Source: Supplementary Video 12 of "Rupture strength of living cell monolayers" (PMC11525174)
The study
The authors grow monolayers of MDCK II cells (dog kidney epithelium) on a collagen scaffold between two test rods, digest the collagen away so that the cell sheet hangs between the rods without a substrate, and measure how the sheet responds to mechanical load. They test what different cytoskeletal and junctional components contribute.

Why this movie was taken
It is the desmoplakin-depleted condition, to be compared with a non-silencing shRNA control filmed in the same way. The cells stably express an shRNA against desmoplakin, an anchor protein connecting keratin filaments to desmosomes (cell-cell junctions). One rod is displaced by a motorised manipulator so that the sheet is stretched at a constant 1% of its initial length per second. Single-panel, low-magnification (2x) bright-field view, greyscale, no fluorescent marker. Images were taken every 1 s; the printed clock is in seconds and runs from -9 s to 355 s, with time 0 the onset of stretch. Scale bar 500 µm.

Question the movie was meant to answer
How does a desmoplakin-depleted monolayer respond to a steadily increasing stretch: does its shape or integrity change, and if so when and where?

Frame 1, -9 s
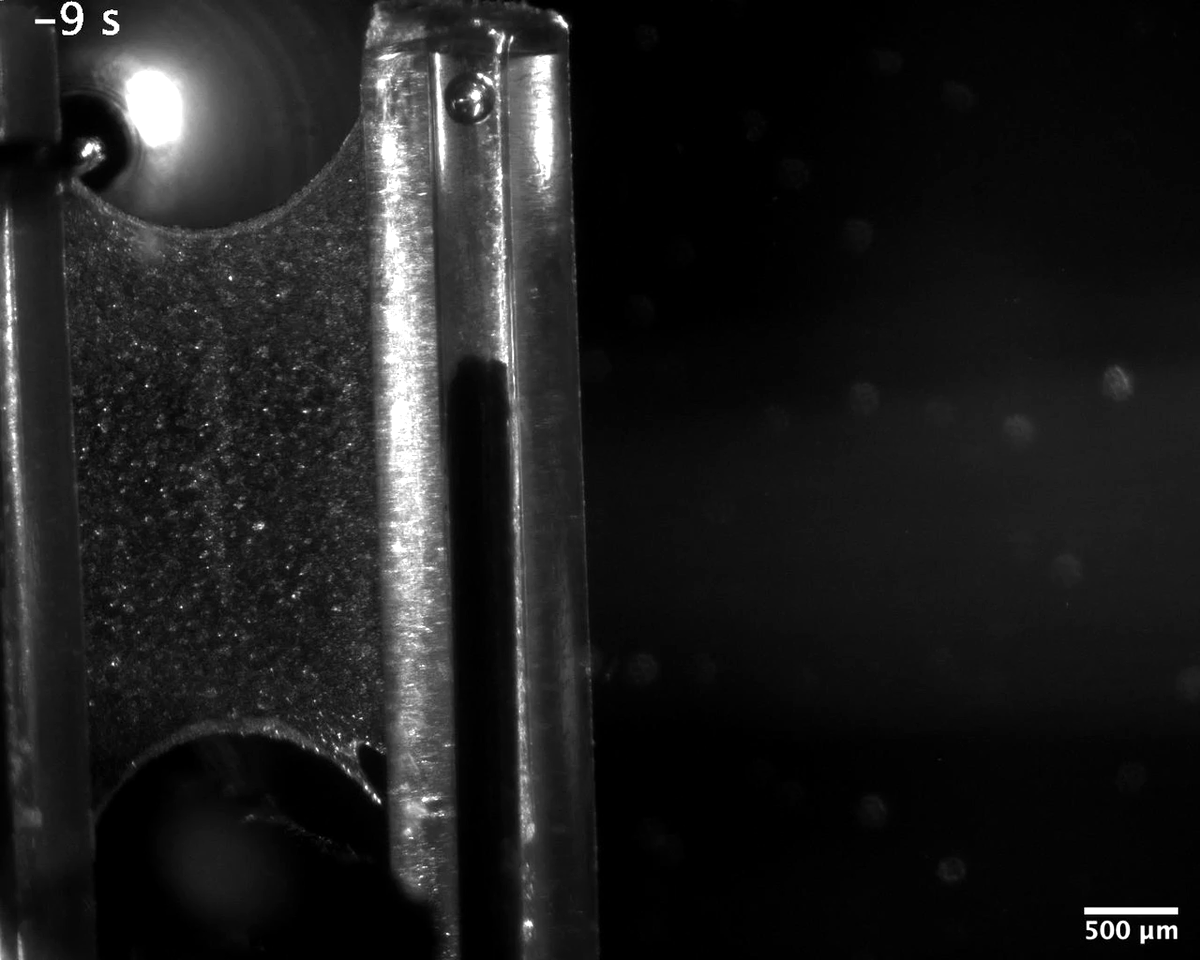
The system is a free-hanging epithelium: MDCK cells joined only to one another and, at two margins, to the test rods. With the collagen digested away, any load must pass from cell to cell. Actomyosin, coupled through adherens junctions, normally generates resting tension and carries load at small strains. Keratin filaments, which desmoplakin anchors to desmosomes, form a second network, known from other work to be slack at rest and to stiffen at large extension. Depleting desmoplakin should uncouple keratin from the junctions, so the ramp asks how far the sheet can extend when that link is weakened.

Before stretch, the monolayer is continuous across a gap of about 1.6 mm, its fine granular texture unbroken over the central area, so the remaining adhesions suffice to hold it together at rest. Both free edges curve smoothly inward between the rods, as expected of a sheet under tension, probably from its own contractility. The one existing flaw is a small opening beside the right-hand rod at the lower free edge, bordered by a thin strand of tissue; stress could concentrate there. Scattered bright specks are probably rounded or extruded cells or debris. Individual junctions and keratin cannot be resolved, so integrity must be judged at tissue scale.

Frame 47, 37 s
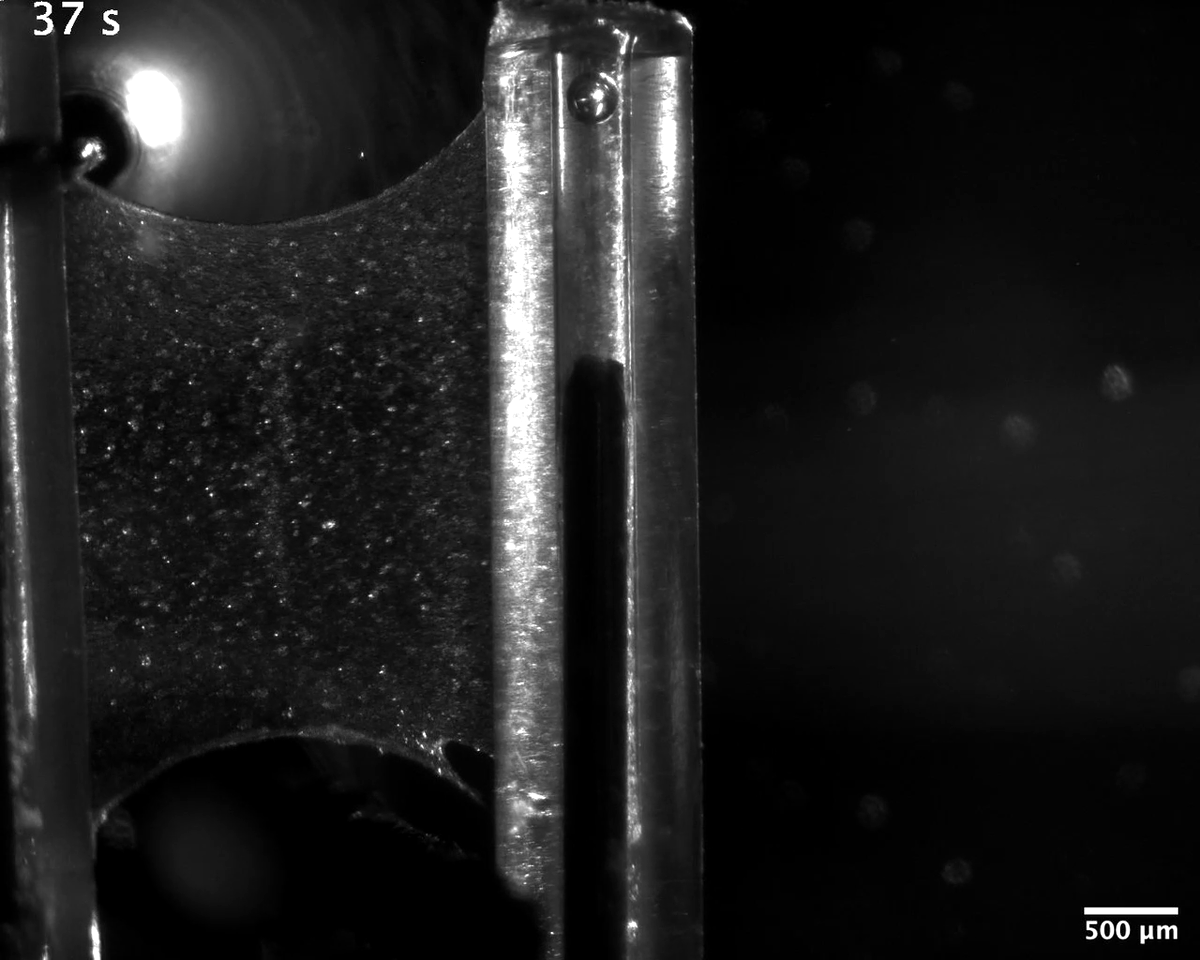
The depleted monolayer is taking up stretch without tearing. By 37 s the gap has grown steadily from about 1.6 to 2.2 mm, roughly 35% strain. Specks across the middle of the sheet spread evenly, so cells there share the load, but by only about 25%. The rest is supplied largely at the margins: specks beside the fixed rod move about 0.13 mm away from it and fresh tissue emerges from its edge. Probably tissue lying against or behind the rod is stretching or peeling free, so gap strain overstates what the average cell feels. The tissue also darkens, as expected if cells elongate and thin, though thickness is not seen directly.

The sheet does not neck: its waist stays as wide or slightly wider, and both free edges flatten, probably because axial tension now outweighs the inward pull of the margins. The flaw beside the moving rod widens by about 65% along the stretch axis, more than the sheet, but its bordering strand holds. This fits a regime borne mainly by actomyosin and adherens junctions, with keratin probably still little engaged, so weakened desmosomal anchorage has yet to matter visibly.

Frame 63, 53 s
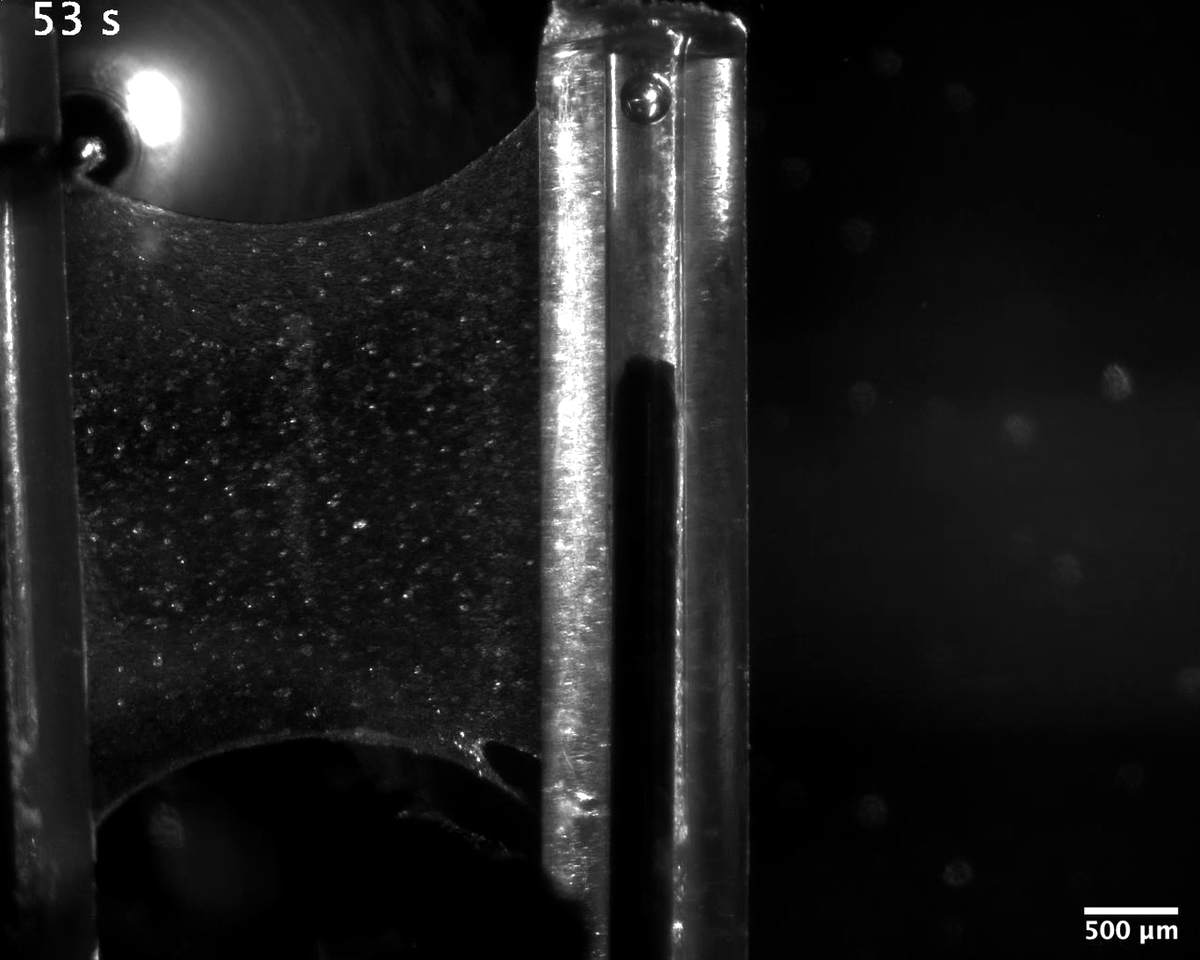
The depleted monolayer continues to stretch as one intact sheet, its gap now extended by roughly 50-55% (about 2.2 to 2.5 mm). A bright speck about 60% of the way across moved about 60-65% as far as the rod, and specks through the middle spread evenly, so those cells share the extension with no weak zone yielding inside the sheet. Tissue still feeds out slowly at the fixed rod, by roughly 40 µm, so cells in the middle are extended by nearer 40% than the 50-55% of the gap.

The waist stays essentially constant and specks keep their spacing across the stretch axis, so tissue area is rising with length. Since cell volume changes little over seconds, the cells are probably flattening, and rearrangement is unlikely to contribute much at this speed. The flaw by the moving rod lengthens only slightly along the stretch axis, and its bordering strand holds, so that stress concentration has not yet started a crack.

The remaining junctions still suffice. Keratin may be starting to tighten, but without a force reading this cannot be judged here.

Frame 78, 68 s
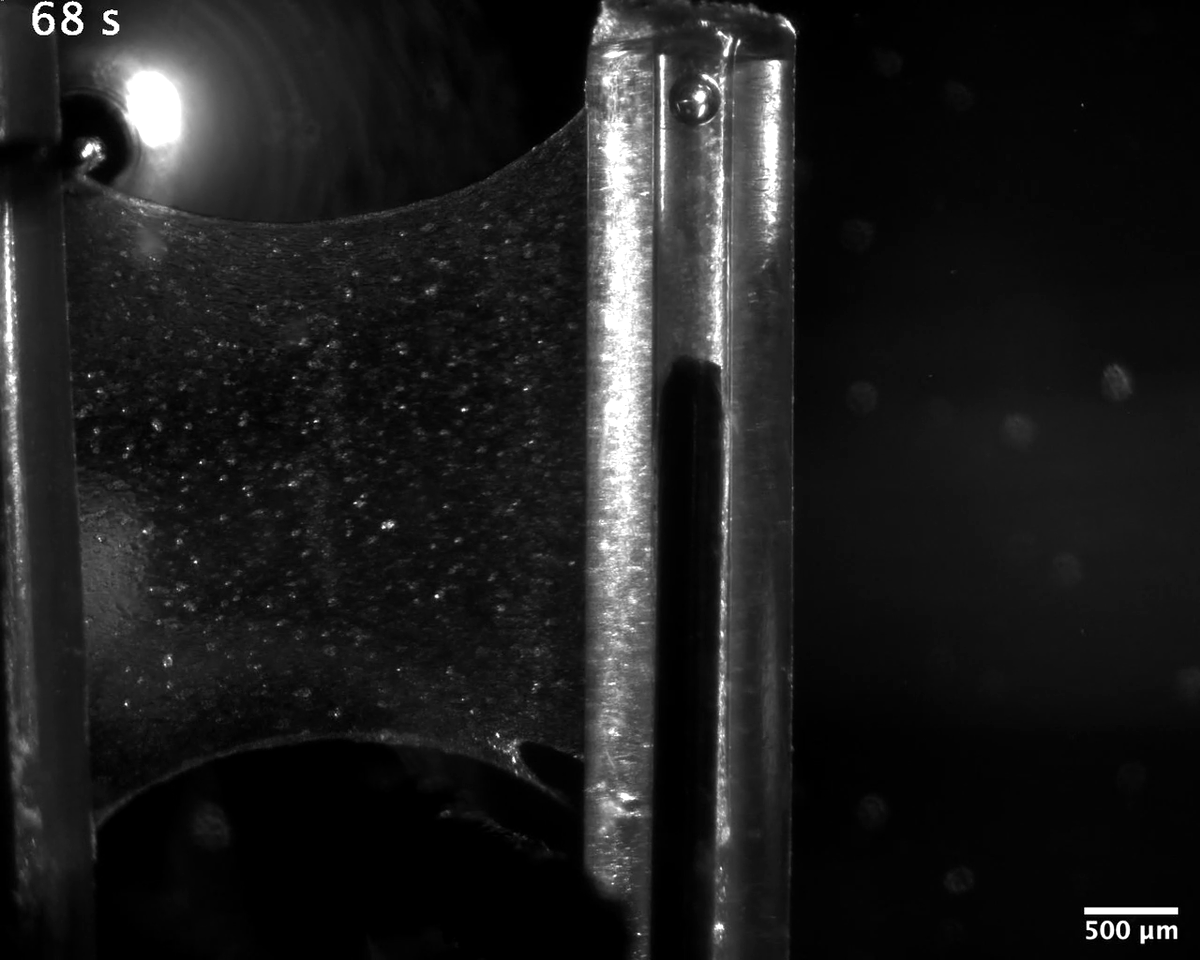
The depleted monolayer is still extending as one intact sheet, its gap now up by roughly 70% (about 2.5 to 2.7 mm). Specks in the middle spread evenly, so cells there continue to share the extension, now at about 50%, while tissue keeps feeding out slowly at the fixed rod. The waist stays nearly constant. The flaw by the moving rod opens slightly more than the sheet as a whole, yet its strand holds and no crack leaves it.

A patch of tissue beside the fixed rod brightens from about 55 s and spreads inward to roughly 0.3 mm. Its granular texture persists, so this is not a hole, and a matching patch crosses the control sheet in its own film. It is therefore most likely light reflected from the apparatus rather than thinning or damage. Weakened desmosomal anchorage has still caused no visible rupture.

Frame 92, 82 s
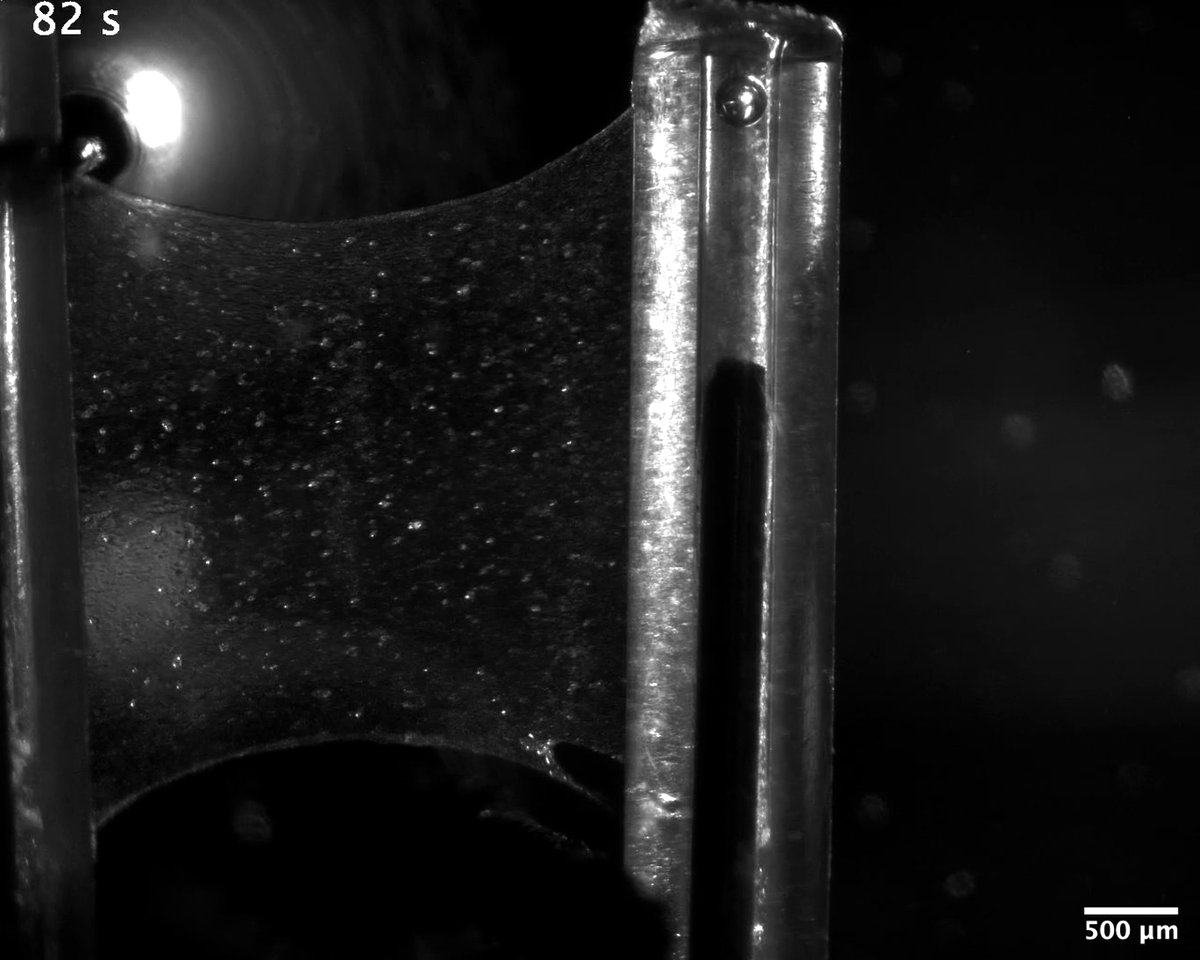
The depleted monolayer keeps lengthening without rupture, its gap now up by roughly 85% (about 2.7 to 2.95 mm). Bright specks 60-70% of the way across still move 60-70% as far as the rod. Those beside the fixed rod move about twice as far as their position predicts, an excess of some 25 µm, because tissue is still being drawn from that margin; cells in the middle are stretched by only about 60%. The waist stays near 2.7 mm, so their projected area must still be increasing on average.

The bright patch beside the fixed rod now reaches about 0.6 mm inward. Its front advances several times farther than the cells it crosses, so it sweeps over the tissue rather than marking a fixed group of cells, as expected of a reflection moving with the rod.

The flaw lengthens by about 9%, matching the sheet, so it is not growing as a crack. The remaining junctions evidently still carry the load, whatever keratin contributes.

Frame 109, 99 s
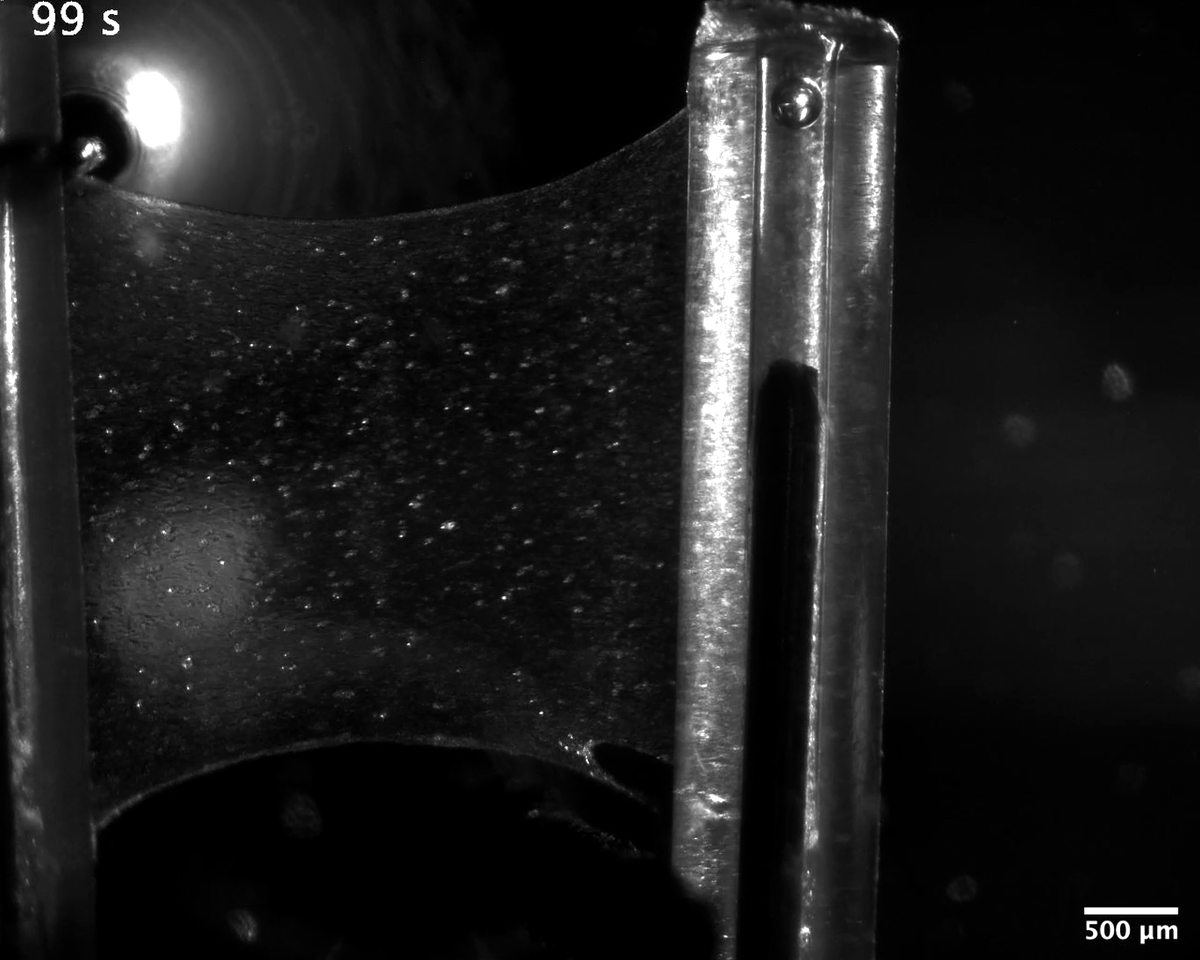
The depleted monolayer now spans a gap twice its starting length and is still whole: the gap grew from about 2.95 to 3.25 mm, just over 100% strain. Specks about 60% and 90% of the way across travelled close to those same fractions of the rod's displacement, so cells still share the extension across most of the sheet. Another 25 µm or so of tissue was drawn out at the fixed rod, which leaves cells in the middle stretched by about 75%. Because the waist holds near 2.8 mm and specks do not close up sideways, those cells have gained about as much area. At constant volume they would average somewhat under 60% of their starting thickness.

The bright patch now reaches about 1 mm inward and fades beside the fixed rod, so it is moving off tissue it once covered, with no lasting change left there.

The flaw lengthens about as much as the sheet, and its strand holds. From other work, keratin tension should become important at large strains like these (PMC13558057). The remaining anchorage and adherens junctions still suffice, though the load itself is unmeasured here.

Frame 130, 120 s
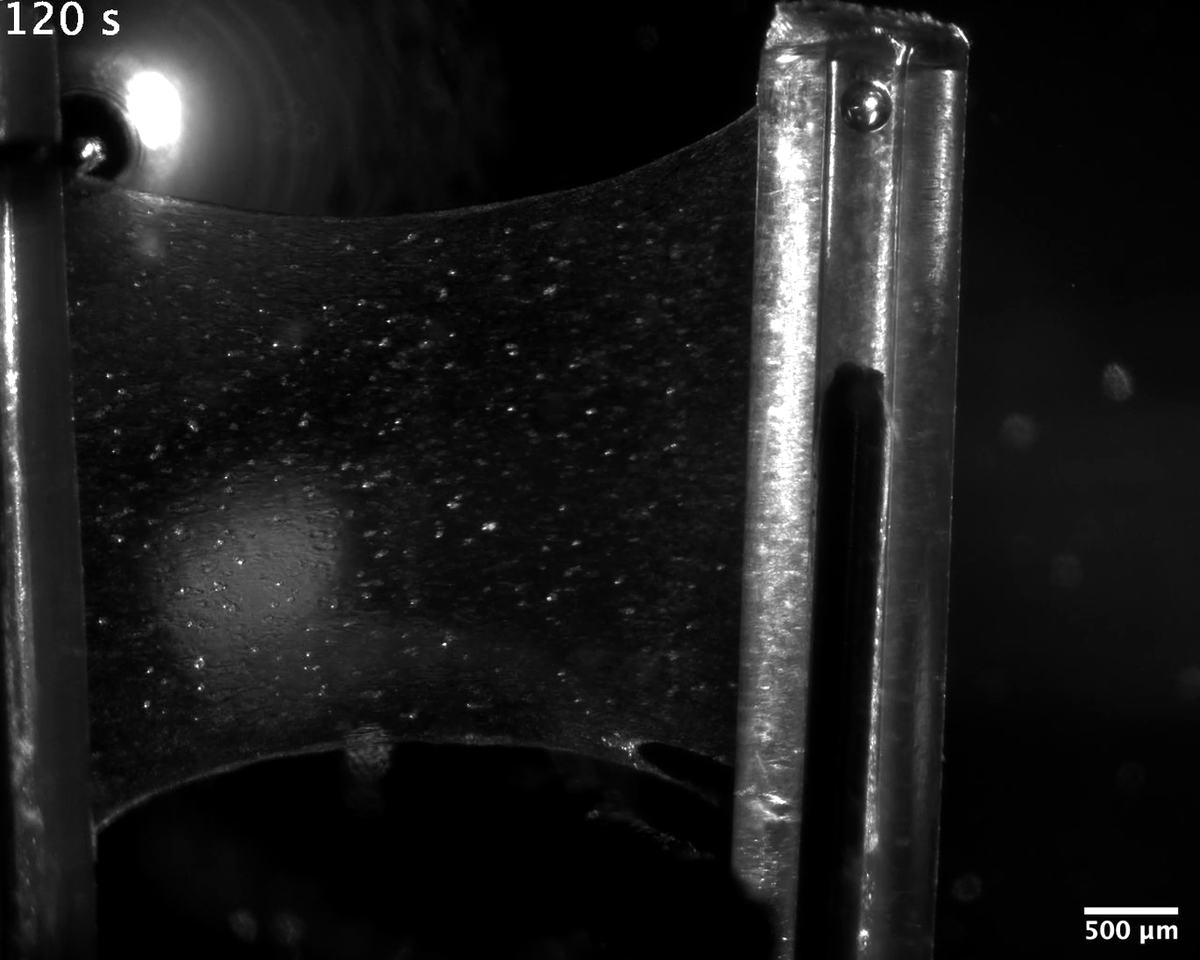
The depleted monolayer is still absorbing stretch without rupture, its gap now up by about 120-125% (roughly 3.25 to 3.6 mm). Landmarks from about one-half to two-thirds of the way across move by nearly those same fractions of the rod's displacement, so cells keep sharing the extension; in the middle of the sheet they are stretched by about 90%. The waist remains about 2.8 mm, implying further growth in cell area and probably thinning.

The bright patch has now left the fixed rod. It advances about as far as the moving rod, well beyond the cells beneath it, and the tissue behind it remains continuous, so it leaves no damage.

The region to watch is the flaw: it lengthens by perhaps 20%, against 11% for the sheet, so tissue around it is probably extending more than average. Its strand holds and no crack leaves it. A clump beside the lower edge moves faster than adjacent tissue and nearly at rod speed, and the control shows a similar one, so it is not a piece of the sheet coming away.

